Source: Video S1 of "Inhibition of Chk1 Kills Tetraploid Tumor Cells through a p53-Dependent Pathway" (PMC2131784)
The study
The authors use human colon carcinoma cell lines (HCT116 and RKO) from which they derived tetraploid clones, carrying twice the chromosome content of their diploid precursors. They compare diploid and tetraploid cells in how they divide and in how they respond to interference with the checkpoint kinase Chk1, with spindle checkpoint proteins, and to the drug cisplatin.

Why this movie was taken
It is part of the basic description of division in tetraploid cells without treatment. The cells are live tetraploid RKO cells expressing a histone H2B-GFP fusion (green), which marks the chromosomes. The green signal appears over a grey image that shows the cell outlines (apparently transmitted light; the paper does not describe this channel). Single panel, filmed as repeated time points on a Zeiss LSM 510 laser-scanning confocal microscope at 37°C and 5% CO2. The frame interval, total duration and scale are not stated, and no clock or scale bar is visible in the frames supplied.

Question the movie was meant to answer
How do untreated tetraploid cells go through nuclear division and cell division, and what do they produce?

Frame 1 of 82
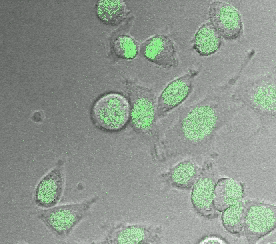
These RKO colon carcinoma cells carry twice the chromosomes of their diploid precursors, so every division must duplicate and sort a doubled set. Histone H2B-GFP is built into nucleosomes and therefore reports where the chromatin is and how tightly it is packed, while the grey image shows cell shape. In a normal division, chromosomes condense, attach to a bipolar spindle and align. The spindle checkpoint holds back anaphase until the kinetochores are attached, then sister chromatids separate and an actomyosin ring cleaves the cell. Extra centrosomes, common in newly tetraploid cells, can instead build multipolar spindles, so the movie asks whether these untreated cells divide in two or into more, unequal parts.

The population is unsynchronised. Most cells are in interphase, spread or spindle-shaped on the substrate, each with an oval nucleus of diffuse H2B-GFP. One cell has rounded up, and its chromatin is patchy with dark gaps, so it is probably in prophase or prometaphase; its spindle is unlabelled, so its polarity cannot be read yet. Above it, two neighbouring cells hold compact, intensely labelled chromatin on their facing sides. They are probably sisters that have just divided and have not yet fully decondensed their chromosomes, though that division preceded this frame.

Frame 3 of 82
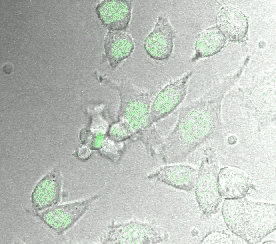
The rounded cell leaves its smooth spherical state and is probably dividing abnormally. Within one frame its surface erupts into large blebs, and its H2B-GFP, patchy before, is drawn into a small dense clump in one part and a fainter mass in another. Now several irregular bodies cluster together: one holds the dense chromatin, and a rounded one beside it holds fainter chromatin. Chromatin in separate bodies fits anaphase and the start of cytokinesis, when the cortex contracts hard and cytoplasm is squeezed outward, and so many bodies would suit more than two spindle poles. The spindle is unlabelled, so the number of chromosome sets cannot be counted yet. Apoptosis is the main alternative, since caspase-cleaved ROCK1 also drives actomyosin contraction and blebbing (PMC11139034). Caspase activity is not reported here, so these frames alone do not exclude death.

The two probable sisters support the mitotic-exit reading. Their compact chromatin has loosened into rounder, more even nuclei, and both cells have changed shape and moved apart, consistent with a return to interphase. The brighter transmitted-light background makes H2B-GFP look weaker elsewhere, so that fading does not show chromatin loss.

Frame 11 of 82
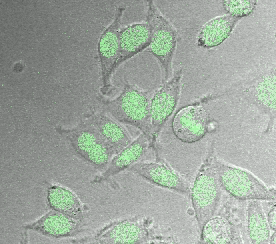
The blebbing cell completes a multipolar division. Three bodies with compact H2B-GFP chromatin first emerge around a bright, rounded fourth body, then spread as their chromatin loosens into interphase nuclei, which rules out death as the cause of the blebbing. The fourth body turns out to hold chromatin too. Two of the bodies, at first rounded side by side, come to share one outline by frame 8, leaving three apparent daughters: two with one nucleus each and a larger one with two touching nuclei. So about four chromatin masses end in three cells, probably because one furrow failed or regressed. The pair covers roughly 1.5 to 1.9 times the area of either single nucleus, so the four masses look broadly similar in size. Extra centrosomes could produce such a spindle and would predict unequal chromosome shares, but neither centrosomes nor chromosome number is reported here.

Nearby, the large flat cell has entered mitosis. It rounded up abruptly, as expected from cortical tension and reduced adhesion, and its diffuse nuclear chromatin condensed into an irregular oblique band, probably late prometaphase or metaphase. Its spindle polarity is still unclear. A large cell at the field edge also rounds up, and two smaller spheres then lie in its place, so it has probably divided, although bright transmitted light hides its chromatin.

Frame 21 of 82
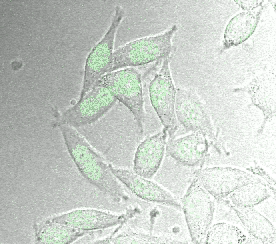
The rounded mitotic cell divides in two, giving a bipolar counterpart to the multipolar division, about three frames after it rounded up. Its chromatin separates into two similar compact masses in two rounded, roughly equal daughters, which soon flatten and re-form oval interphase nuclei whose areas differ by only about a tenth. A doubled chromosome set therefore does not prevent an orderly division, probably because its centrosomes formed or clustered into two poles, though the spindle is unlabelled.

The multipolar division ends differently. By frame 15 its two single-nucleus daughters come together, and their nuclei touch and then move as one bilobed pair inside a single outline. Their cytokinesis probably never finished, so an open bridge let the furrow regress; close overlap is less likely because the pair persists. This revises my three-daughter count: four chromatin masses now appear to share two cells. In each, the paired masses lie pressed together, usually with a waist between them, while both cells spread and migrate. Apparent H2B-GFP fading again follows the brighter transmitted-light background.

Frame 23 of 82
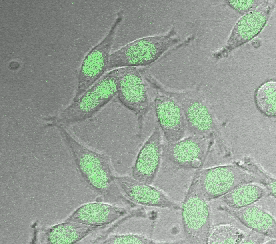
Another tetraploid cell has probably entered mitosis. At the right edge of the field, an irregular cell with thin protrusions pulls in and becomes a smooth sphere within about one frame, as expected when cells entering mitosis release adhesions and raise actomyosin tension in the cortex. Its H2B-GFP is now an irregular central mass with a ragged border, unlike the smooth oval nuclei nearby, which suggests condensed chromosomes in prometaphase. Early death is less likely because the cell has no blebs or fragments, but the field edge cuts it off and its spindle polarity cannot be read.

The two cells left by the multipolar division remain spread, each with an elongated H2B-GFP nucleus still waisted in the middle. The paired masses have therefore stayed together, which supports failed cytokinesis, although the signal cannot show whether their envelopes have fused. H2B-GFP looks stronger everywhere only because the transmitted-light background has darkened, so chromatin content has not demonstrably changed.

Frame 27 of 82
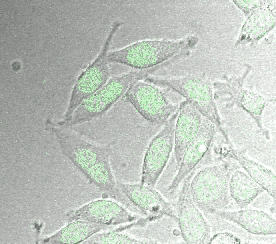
The rounded cell at the field edge leaves its rounded state and re-spreads, which fits mitotic exit and weakens the alternative of early death. It stays spherical for one more frame, then abruptly becomes small and irregular with a refractile bulge beside it, and by now has extended several thin protrusions around a compact H2B-GFP nucleus. As the mitotic kinase Cdk1 is switched off, cells generally relax cortical tension and rebuild adhesions. The visible cell is probably one daughter, its sister lying out of view, but no anaphase or furrow was captured, so the number of products is unknown; exit without division also remains possible.

In the two cells from the multipolar division, a notch still separates the paired H2B-GFP masses, most sharply in the lower cell. They therefore look like two nuclei pressed together in each cell rather than one fused nucleus. Both cells stay spread, as failed cytokinesis would predict. Neighbouring interphase cells elongate and crawl past one another without dividing.

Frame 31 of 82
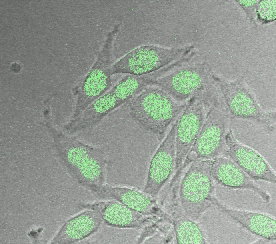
One product of the multipolar division now looks clearly binucleate. In the upper cell, the paired H2B-GFP masses move apart until a narrow chromatin-free gap separates two smooth oval nuclei, while the cell keeps one continuous, spindle-shaped outline. This strengthens the failed-cytokinesis reading and argues against nuclear fusion here: each chromosome set probably rebuilt its own envelope, and cytoskeletal forces on the nuclei can then shift them independently. A very late division is unlikely, because no furrow forms between them. In the lower cell the masses stay pressed together, and the notch between them softens and returns, so two overlapping nuclei and one bilobed nucleus both remain possible.

The cell near the right edge continues its return to interphase. It flattens into a broader shape around a larger, more even nucleus, as expected when chromatin decondenses and adhesions re-form.

No new division is visible; the other cells mainly crawl and change shape. The apparent gain in H2B-GFP follows darkening of the transmitted-light background, so it does not show more chromatin.

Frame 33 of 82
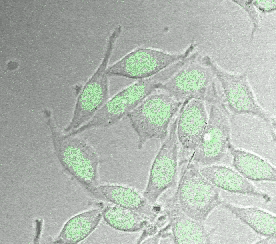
The two nuclei of the upper binucleate cell come back together. The gap between them closes within about a frame, and they now touch or overlap slightly out of line, with a waist still marking the boundary. Because this contact is reversible, it does not show nuclear fusion. More likely, the two nuclei share one cytoplasm and are shifted by microtubule motors, actomyosin or the cell's own narrowing as it moves. Still no furrow forms between them, so failed cytokinesis remains the best reading. In the lower cell, the notch softens again, leaving one bilobed nucleus or two overlapping nuclei equally possible.

In the crowded central group, one elongated cell draws its edges into a compact oval with a sharper outline. It could be starting to round for mitosis, but its H2B-GFP is still diffuse, so simple retraction during migration is just as plausible. No new division is visible, and the paler H2B-GFP follows the brighter transmitted-light background.

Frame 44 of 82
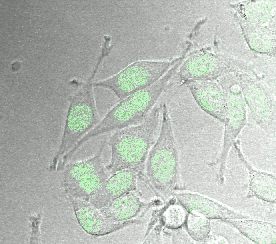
Another tetraploid cell goes through mitosis and probably divides. Below the central group, a large spread cell retracts and by frame 41 has rounded into a sphere, its H2B-GFP condensed into an irregular central mass, consistent with prometaphase or metaphase. About two frames later two smaller rounded bodies sit side by side where it was, as expected when anaphase and furrowing follow quickly. Their chromatin is hard to see against the bright transmitted light, and a further rounded cell lies close to them at the edge of the field. It was already at the edge before the split, so it is probably not a third product, but equal segregation and exactly two products are not established.

The two products of the multipolar division remain undivided. In the upper cell, the nuclei separate by a clear gap and then touch again, confirming that the contact is reversible and that they have not fused. In the lower cell, the paired masses round up with a deep notch between them, which favours two nuclei, though one bilobed nucleus is not excluded.

The compact oval cell from the last note spreads and moves away with diffuse chromatin, so its retraction belonged to migration rather than mitotic entry.

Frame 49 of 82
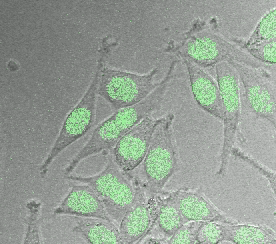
The probable division below the central group now looks more secure, because its rounded products are returning to interphase. They lose their bright, spherical outlines and settle among their neighbours, and small, smooth oval H2B-GFP nuclei now lie in flattened cells there. This fits chromatin decondensing and adhesions re-forming after mitotic exit. The cells are crowded and the chromatin was hidden by bright transmitted light for several frames, so exact sister identity and equal segregation remain unproven.

In the lower product of the multipolar division, the paired mass briefly shows a third lobe, then resolves into two rounded nuclei with a deep notch. The extra lobe is probably a neighbour's nucleus overlapping as that cell crawls past, since no rounding or condensation accompanies it. The clearer pair strengthens the binucleate reading. In the upper cell the two nuclei still touch, slightly offset, with no furrow, so both cells keep their doubled nuclei while migrating.

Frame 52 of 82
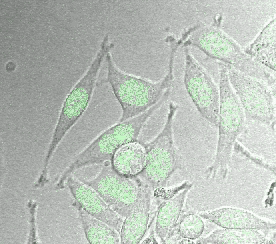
Another tetraploid cell is entering mitosis, and it does so wedged between the upper binucleate cell and its neighbour. The cell first draws in its tapered end while its H2B-GFP nucleus stays smooth and becomes rounder. The chromatin then turns irregular and off-centre, and within one more frame the body snaps into a sphere with patchy H2B-GFP broken by clear gaps. This order fits chromosomes condensing as adhesions are released and cortical actomyosin tension and internal pressure rise, probably in late prophase or prometaphase. The absence of blebs or fragments argues against death, but the unlabelled spindle could be bipolar or multipolar.

In the crowded lower group, a smaller cell is also round, but it was already rounded near the field edge several frames ago, and its mottled chromatin has formed no plate in that time. Weak attachment is therefore at least as likely as mitotic entry, although bright transmitted light makes its condensation uncertain.

Both products of the multipolar division stay spread and undivided, with their nuclear pairs in contact, so neither has yet followed its neighbour into mitosis.

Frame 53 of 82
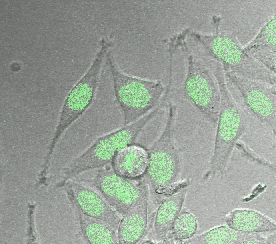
The rounded cell wedged beside the upper binucleate cell has probably moved into prometaphase. Its H2B-GFP, patchy and spread through much of the sphere one frame ago, is now gathered into a denser, irregular central mass surrounded by mostly chromatin-free cytoplasm. This is what would be expected once the nuclear envelope breaks down and microtubules and motors capture chromosomes and draw them toward the spindle middle. The mass is not yet a clean plate: a fainter patch extends to one side, which could be chromosomes still congressing, a tilted plate, or a branched arrangement on a multipolar spindle. Anaphase has not begun, and the cell stays spherical without blebs.

The smaller rounded cell in the lower group keeps mottled chromatin without a clear plate, so its mitotic entry remains uncertain. Both binucleate cells stay spread, their paired nuclei still touching across a waist. The stronger H2B-GFP elsewhere follows darker transmitted light, so it does not report more chromatin.

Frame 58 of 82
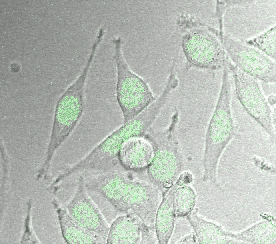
The rounded cell beside the upper binucleate cell is still in mitosis, and anaphase has not begun. It remains a tight sphere while its H2B-GFP mass moves from the centre to one side, forms a short oblique and then flatter band, and ends as a looser central patch. A rotating or tilting spindle, or chromosomes still congressing, would explain this shifting arrangement. The spindle checkpoint is probably holding sister chromatids together until the kinetochores are attached, though checkpoint activity is not reported here. No separate chromosome sets appear, so spindle polarity remains open.

The smaller rounded cell in the lower group was probably not entering mitosis: it quickly lost its spherical shape and keeps a smooth oval nucleus. Near the upper right, an elongated cell pulls in its tail and becomes a compact oval with diffuse chromatin, which could precede mitosis or simply reflect migration. Both binucleate cells remain undivided, the upper stretching further as its paired nuclei stay in contact.

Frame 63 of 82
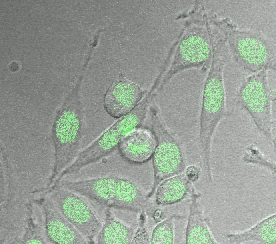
The rounded cell beside the upper binucleate cell is still held before anaphase. Its H2B-GFP mass changes from an oblique band to an irregular, branched-looking clump, then to a denser crosswise band, without separating into distinct sets. It has now stayed round for about 11 frames, longer than the few frames of rounding in the cell at the field edge. Slow alignment of a doubled chromosome set, or a spindle with extra poles, could keep the checkpoint active, but a rotating bipolar spindle would also shift the band.

Just above, the tapered cell pulls in its long process and becomes nearly spherical within the last frame, probably preparing for mitosis. Its nucleus is off-centre and not clearly condensed, so retraction alone remains possible.

The upper binucleate cell's nuclei part by a clear gap, then come close again without a furrow, while the lower pair keeps its notch. The compact oval cell near the upper right re-spreads with a smooth nucleus, so its retraction was migratory.

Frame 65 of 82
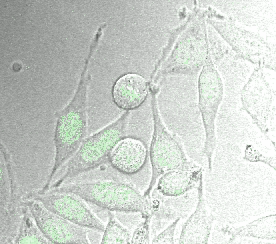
The tapered cell above the upper binucleate cell is now clearly in mitosis, so its retraction was mitotic rounding and not migration alone. Its nucleus still had a fairly compact outline when it drew in its process. One frame later its H2B-GFP is a ragged, branched mass, and the cell then tightens into a smooth sphere around an irregular, roughly central clump. This fits condensation and nuclear-envelope breakdown followed by chromosome capture in prometaphase, although the envelope and spindle are unlabelled.

The older rounded cell swings its chromatin band by nearly a right angle into a narrow, straight bar, as a rotating or tilting metaphase spindle would. A single plate favours a bipolar spindle over extra poles, without proving it. H2B-GFP then looks scattered, but bright transmitted light hides it, so anaphase cannot be inferred; no furrow appears.

The upper binucleate cell's nuclei press together again into one elongated contour, and both binucleate cells remain undivided.

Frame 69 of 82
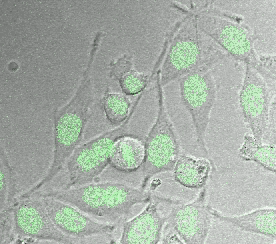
The tapered cell completes an apparently bipolar division. Its H2B-GFP gathers into a short central band, and one frame later the sphere has split into two irregular, blebbing bodies joined by a ragged bridge. Such blebs are common in cytokinesis, when the contracting cortex squeezes cytoplasm outward. Both bodies round up and now hold similarly compact chromatin, and the upper one is pushing out a thin, ruffled protrusion as it begins to re-spread. Two masses in two cells fit orderly segregation, though exact chromosome shares and final abscission are unproven.

The older rounded cell, by contrast, remains before anaphase after about 17 frames, while its neighbour rounded and divided in only a few. Its chromatin is now a distinct oblique bar, so the earlier scattered look was not segregation. One or a few unattached kinetochores could keep the checkpoint active despite near-complete alignment, but defective anaphase triggering is also possible.

The upper binucleate cell's nuclei part slightly and touch again; both binucleate cells remain undivided.

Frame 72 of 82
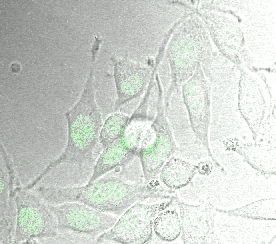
The two cells from the bipolar division are returning to interphase and parting. The upper one flattens from a sphere into an angular, attached cell, and its compact H2B-GFP loosens into a larger oval nucleus. The lower one moves away and wedges beside the upper binucleate cell, still fairly rounded but with an enlarging nucleus. Each keeps one nucleus, so this division has so far held, unlike the multipolar one; final abscission cannot be seen.

The older rounded cell has now stayed spherical for about 20 frames. Its chromosomes still form a single upright bar one frame into the interval, consistent with continued metaphase delay. Bright transmitted light then hides them, so anaphase cannot be excluded, but no furrow appears. One nucleus of the upper binucleate cell slides partly beneath or above this sphere, so its apparent loss is overlap. The lower pair's notch softens again without division.

In the lower group, another small cell now looks rounded, but its chromatin is too faint to show whether it is mitotic.

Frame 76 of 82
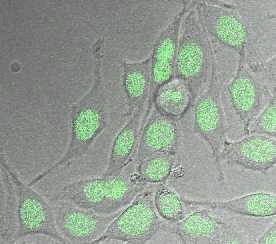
The older rounded cell remains arrested in mitosis after about 24 frames. Once the transmitted light dims, its H2B-GFP is still one connected central mass in a smooth, unfurrowed sphere, so the anaphase I could not exclude has not happened. The mass is no longer a neat bar but a ragged band with a lobe to one side. The plate may be tilted, or extra poles may be pulling it into arms, which reopens the multipolar option. Chromosomes may also be slipping from a plate held too long; in other cells, prolonged metaphase can weaken sister cohesion.

The upper binucleate cell slides up past this sphere with both nuclei intact, confirming that the apparent loss was overlap; they now lie end to end across a sharp waist. The lower pair again shows a deep notch. The lower daughter of the bipolar division elongates around one smooth oval nucleus, so both sisters are back in interphase. The small rounded cell in the lower group has diffuse chromatin, so it was not mitotic.

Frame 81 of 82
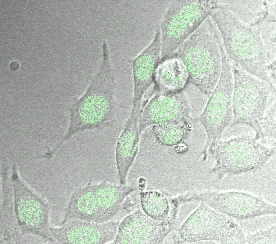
The older rounded cell is still stuck in mitosis about 29 frames after it rounded up, and the movie nearly ends without showing its outcome. Its H2B-GFP re-forms an oblique band, then becomes an irregular off-centre clump, but never splits into separate sets, and no furrow cuts the sphere. These repeated rearrangements fit a spindle that keeps turning or cannot hold every chromosome at its middle, so the checkpoint probably remains active. Extra poles and chromosomes slipping from an overheld plate remain possible; the latest scattered look comes under bright transmitted light and does not show segregation.

The upper binucleate cell crawls away from this sphere with its nuclei end to end. Their waist is now hard to see, but earlier reversals argue against reading this as fusion. The lower pair keeps its notch, so neither product of the multipolar division has divided again. In the lower group, the small cell rounds and then becomes oval again around an uncondensed nucleus, so this was probably temporary detachment, not mitosis.

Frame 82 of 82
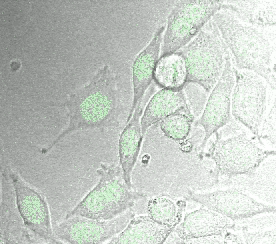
The long-rounded cell ends the movie with no sign of anaphase, about 30 frames after rounding: the sphere has no furrow and no two chromosome sets lie apart. Its chromatin arrangement can no longer be read. A narrow, upright H2B-GFP streak lies to one side, but it follows a dark line in the bright transmitted-light image, so it does not show that the chromosomes have realigned into a plate. A bipolar spindle held back by a few unattached kinetochores, extra poles, and chromosomes slipping from a plate held too long all remain possible, and the cell's fate stays unknown.

The lower binucleate cell narrows and ruffles at its upper edge as it migrates, and its nuclei press into one elongated contour. Similar merging has reversed before, so this does not show fusion. Neither multipolar product has divided again.

Untreated tetraploid cells therefore show at least two outcomes here: apparently orderly bipolar divisions into two cells, and one multipolar division whose sets probably ended up paired in two cells by failed cytokinesis.

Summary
Tetraploid RKO cells must sort a doubled chromosome set on an unlabelled spindle, normally under a checkpoint that delays anaphase until kinetochores attach. H2B-GFP shows chromatin condensing and separating, while the grey image shows cells round, cleave and re-spread; times are frame numbers because the interval is unknown. A cell rounded at frame 1 blebbed violently (frames 2–3) and apparently divided multipolarly, giving about four chromatin masses by frame 8. By frame 15 these seemed to be paired in two cells, probably through failed cytokinesis, and neither cell divided again by frame 82. A large flat cell rounded at frame 10 and had split in two at frame 13. A tapered cell rounded at frames 63–64, had split at frame 67, and its daughters were back in interphase by frame 76. Another cell rounded by frame 41 and probably split at frame 43. Two cells at the field edge are less clear: one probably divided at frames 7–9, and one rounded at frame 22 and re-spread by frame 27. One cell rounded at frame 52 and was still without anaphase at frame 82. Between divisions, cells mainly crawled and changed shape.

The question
The movie answers partly. Untreated tetraploid cells can divide in an apparently orderly, bipolar way into two single-nucleus daughters with nuclei of similar area (frames 10–21 and 63–76). They can also divide multipolarly: about four chromatin masses of broadly similar size formed (frames 2–8) but apparently ended as two cells with paired nuclei (by frame 15, with a clear gap in the upper cell by frame 31). The pairing implies that some furrows failed or regressed. With so few divisions, one of them incomplete at the end, the movie cannot give frequencies; in other work, 29% of binucleated HCT116 cells divided multipolarly (PMC3208627). Spindle poles, centrosomes, chromosome counts and final abscission are not shown, so the DNA content of any product, including whether a pair restores tetraploidy or is aneuploid, remains unknown.

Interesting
First, two cells rounded beside each other, but one split within about 3–4 frames, much like the other bipolar divisions here, while the other stayed without anaphase for about 30 (frames 52–82). Its chromatin bar repeatedly turned or lost its shape, which could mean unattached kinetochores, a rotating spindle, extra poles, or the partial loss of sister cohesion known from extended metaphase (PMC3149067). The delay is well supported, its cause is not. Its fate is also open: a companion movie of untreated tetraploid cells shows an aborted division leaving a single daughter. Imaging tubulin, centromeres and Mad2, with and without an Mps1 inhibitor, would test this.

Second, multipolar products apparently rejoined in pairs, which could reduce how many chromosome sets are lost. At frame 31 the paired nuclei covered almost the same total area in both cells, which fits a roughly even split of chromatin, although area does not measure DNA. I am fairly confident that the cells are binucleate, but less so about how they arose, since overlap and crowding limit tracing. A membrane and midbody marker, followed by chromosome painting of the tracked cells, would distinguish furrow regression from cell fusion.

Third, paired nuclei in the upper cell repeatedly parted and touched (frames 30–69), suggesting cytoskeletal forces move them independently. The movement is clear, its mechanism a guess. Lamin imaging with dynein or myosin inhibition would test it.

